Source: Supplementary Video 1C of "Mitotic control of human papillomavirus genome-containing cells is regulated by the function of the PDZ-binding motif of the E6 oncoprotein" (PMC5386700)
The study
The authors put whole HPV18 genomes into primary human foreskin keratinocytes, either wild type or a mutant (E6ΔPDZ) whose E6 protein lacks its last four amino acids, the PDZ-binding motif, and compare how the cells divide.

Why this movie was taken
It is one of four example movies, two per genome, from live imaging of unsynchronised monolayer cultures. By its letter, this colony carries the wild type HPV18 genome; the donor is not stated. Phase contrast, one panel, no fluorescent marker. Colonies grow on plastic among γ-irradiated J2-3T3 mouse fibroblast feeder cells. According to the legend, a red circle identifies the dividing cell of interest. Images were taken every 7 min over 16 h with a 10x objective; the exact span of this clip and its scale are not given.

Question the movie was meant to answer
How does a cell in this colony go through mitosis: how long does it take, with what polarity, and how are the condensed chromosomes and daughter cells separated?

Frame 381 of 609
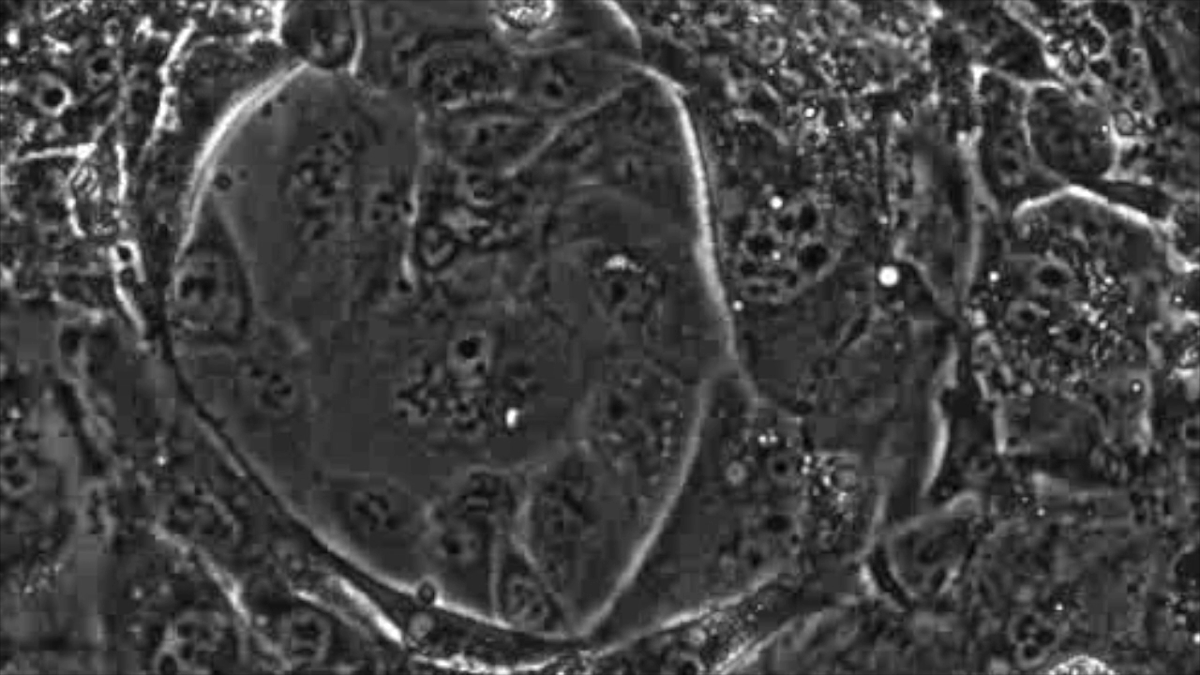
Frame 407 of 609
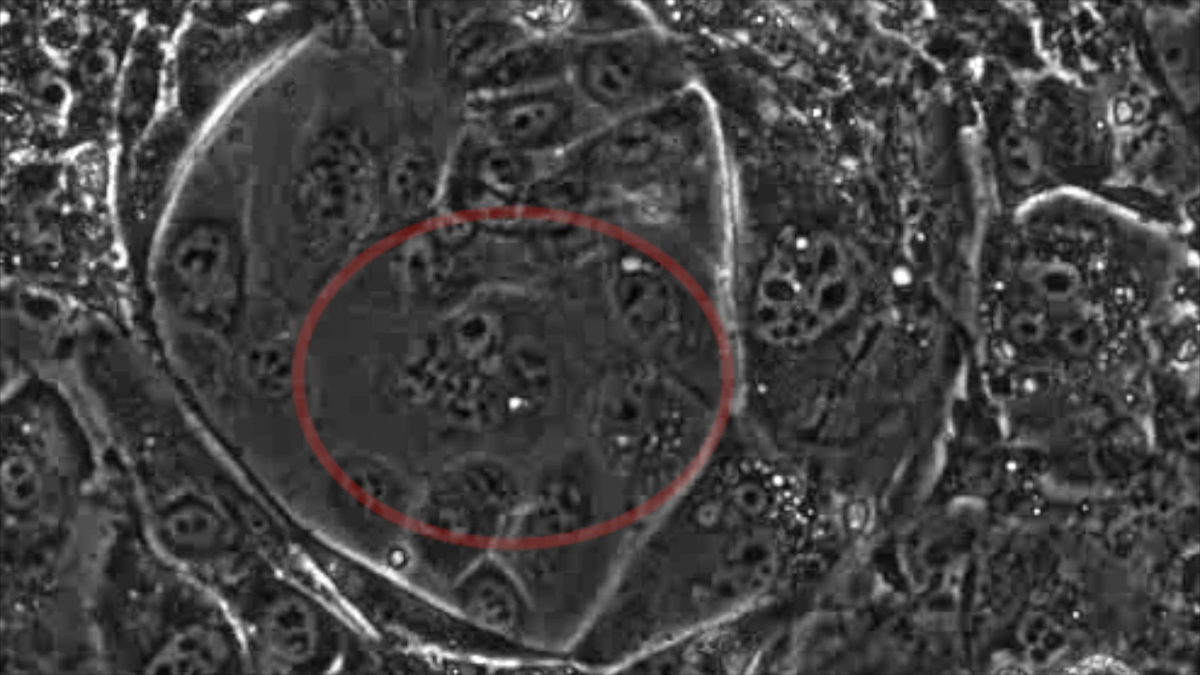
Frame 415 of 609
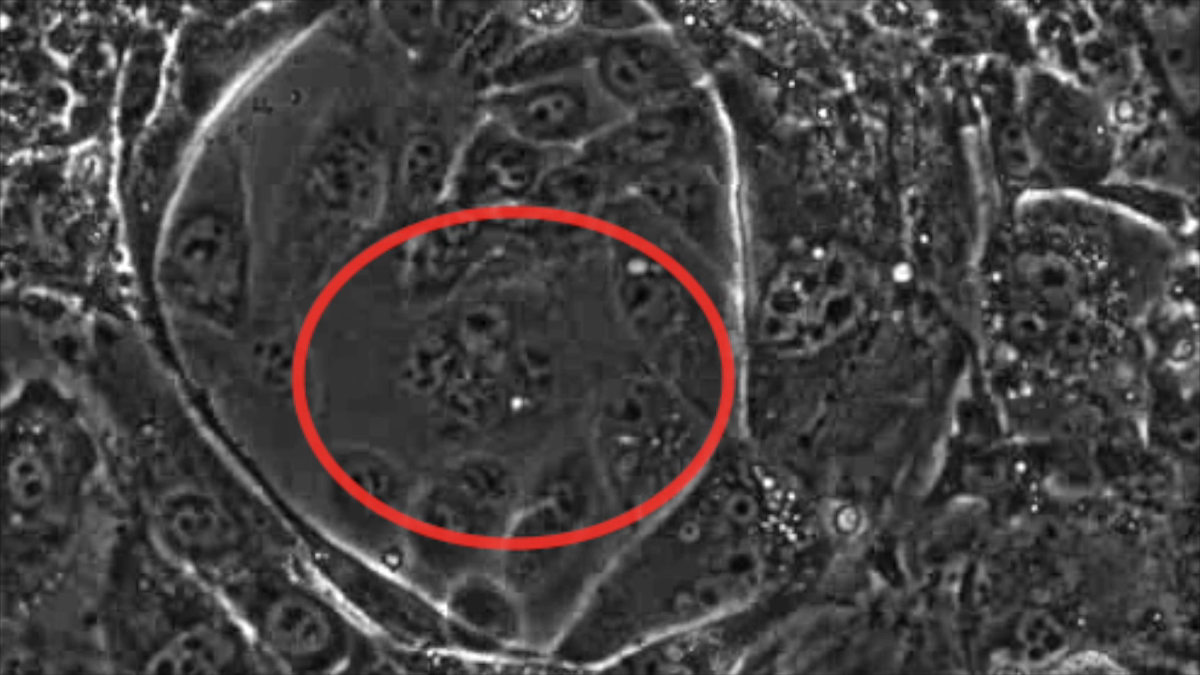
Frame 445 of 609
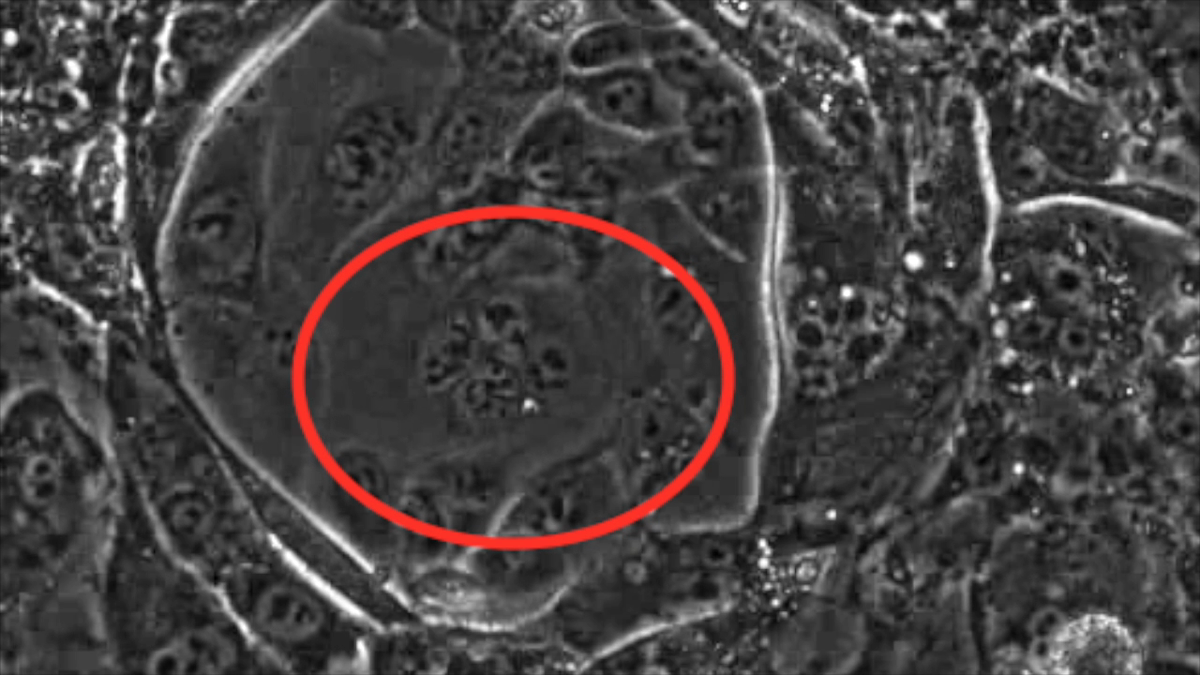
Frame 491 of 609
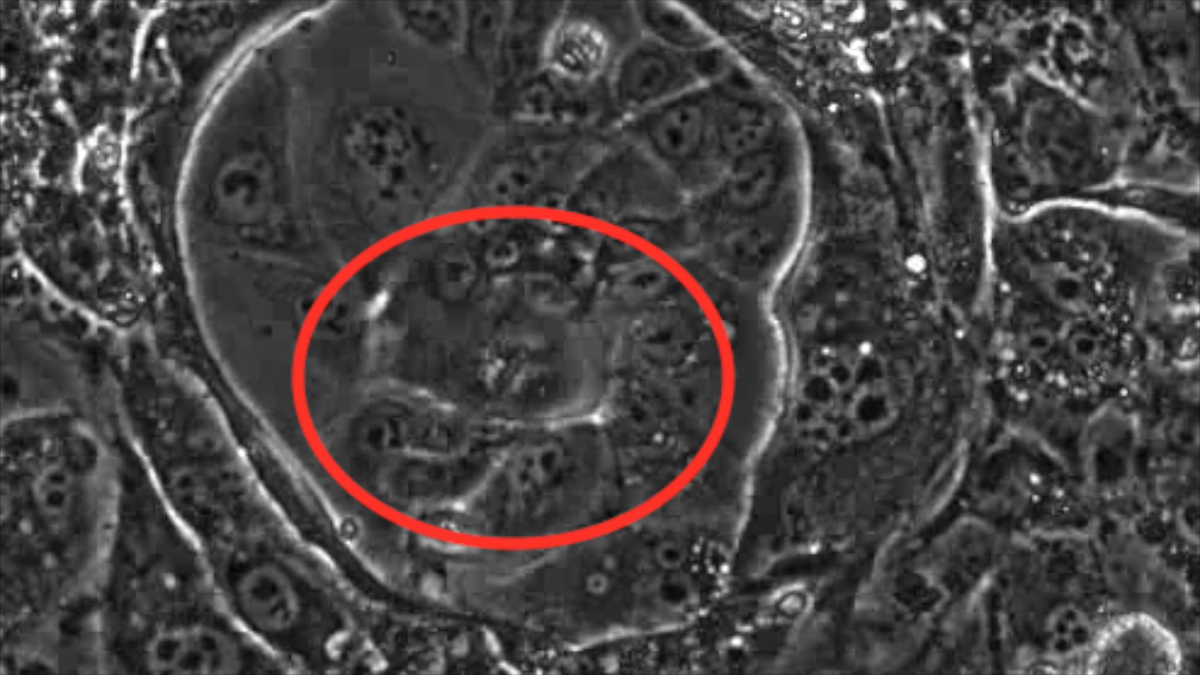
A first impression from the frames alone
A giant cell with a lobed or multiple nucleus goes through a mitosis two to four times longer than its neighbours', yet forms only two visible daughters. Frames show: a rosette of nucleolus-like bodies without internal cell borders dissolves together around frames 465-475. The cell takes most of an hour to round and furrows around frame 535. Loss of nucleoli to separation is roughly 90-100 min if each five-frame picture is 7 min, against about 20-45 min for small neighbours. Inference: a polyploid or multinucleate cell may need longer to align chromosomes or cluster extra spindle poles. Simultaneous nucleolar loss fits one shared cytoplasm.

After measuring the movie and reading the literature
Giant multinucleate cell divides slowly into two
One giant skin cell carrying human papillomavirus, with about four nuclei sharing one cell body, took about an hour and a half or more to divide, roughly two to four times as long as eight neighbours, and gave two visible cells; the paper itself shows and times this same cell as its example of an abnormal division.

The circled keratinocyte is a very large, flat cell with about four separate clusters of nucleoli and no border between them, sharper in the published still. Between frames 465 and 475 all clusters lose their nucleoli, as expected of nuclei in one cytoplasm. The cell pulls in its wide skirt, shows a disordered, multi-armed chromatin mass, is round at 515-525, parts its chromatin at 531 and is furrowed at 535.

The movie holds one new picture per five frames, 7 min apart. Last nucleoli to furrow takes 13-15 steps, 91-105 min. Eight neighbours scored the same way took 28-49 min, so 1 of 1 giant cell is slower than 8 of 8 neighbours, by 1.9 to 3.8 times. The scoring is by eye, within one step; an automatic version failed its own control. Two daughters are visible, the upper with a dark lobed nucleus, the lower with a large, possibly double one. A third fragment behind the bright halo at 535 is not excluded.

What causes the delay is untested. Poles, DNA content, membranes and checkpoint activity have no marker here. Several nuclei, synchrony and slowness are seen; polyploidy and pole clustering are inferred. Part of the extra time is the slow retraction of a very wide cell, which needs no spindle fault. The two-way cut could come from clustered poles or from failed side furrows.

Other movies speak partly against a general rule. In S1B a binucleate mutant cell also divides slowly, but into three. In Supplementary Video 2 a mutant cell with over 15 nuclei loses its nucleoli together, without a clear split in the sampled frames. The two-daughter outcome therefore repeats in 0 of 2, and no second wild-type case exists. S1A was not scored.

The finding is already in print. Figure 2B is this exact cell: its zero is movie frame 461 and its separation, at 1 h 46 m 38 s, is frame 535. The text calls the abnormal divisions multi-radial and over 1 h 45 min, against just over 1 h for normal ones, and the supplement says multinucleate mutant cells can enter mitosis. Only the words 'starts with about four nuclei, ends as two cells' are missing from the passages read, and the figure shows both. Bipolar and multipolar division of binucleate human cells, keratinocytes included, is also known. The observation is correct but is what the movie was published to show, so it scores low.

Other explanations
1. One lobed giant nucleus, not several. For: phase contrast shows the nuclear envelope poorly. Against: separate clusters at 435-461, sharper in Fig. 2B. About 15%; it would not change the timing.
2. Several overlapping mononucleate cells. For: no membrane marker. Against: one outline retracts and rounds as one body and all clusters vanish together. About 3%.
3. The delay is geometric: a very flat, wide cell rounds slowly. For: still pulling in at 475-511. Against: it stays round for a further 3-4 steps (511-531) with disordered chromatin. About 35% as a substantial contributor; it can act alongside the best explanation.
4. Multipolar anaphase with failed side furrows, giving two daughters, one perhaps binucleate. For: the authors' label; possible double nucleus in the lower daughter at 575-591; S1B divides three ways. Against: no third furrow seen. About 40%; not separable here from pole clustering.
5. Timing artefact from repeated frames. Against: one real picture per 5 frames, and the Fig. 2B clock agrees. About 1%.

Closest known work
Nearest: PMC5386700 (source, opened): same cell, same pictures, same duration. Left as new: only the wording that this WT example starts with about four nuclei and ends as two cells, both visible in its Fig. 2B.
PMC3208627 (opened, passages): about 92% of drug-made binucleate human N/TERT-1 keratinocytes enter mitosis; abstract: p53 defects raise multipolar mitosis and centrosome clustering prevents it. Same idea; differs in labelled, drug-made binucleate cells; no mitotic durations in the passages read.
PMC5355243 (opened, passages): asbestos-made binucleate human cells followed live, dividing bipolar or multipolar to aneuploid daughters. Same kind of fate; different cells and cause.
PMC7250578 (opened, passages): centrosome clustering and loss in new tetraploid cells; no durations in the passages read.
PMC11287020 (opened, passages; abstract): after genome doubling, clustered pseudo-bipolar or multipolar mitosis by cell line.
PMC6721694 (not opened, abstract only): polyploid cells dividing multipolar.

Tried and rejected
An automatic count of dark pixels in a fixed box, meant to time nucleolar loss, failed its positive control: it rose rather than fell at mitotic entry in both the giant cell and a neighbour, because the rounding cell and halo darken the box. It neither supports nor refutes the timing, which rests on eye scoring at one-picture resolution and the clock in Fig. 2B. Compression blocks limit counting of nuclei in the movie; Fig. 2B was used instead. S1A cells and uncircled cells of S1D were not scored. Searches for mitotic duration against number of nuclei found no clear match, which does not show that none exists.

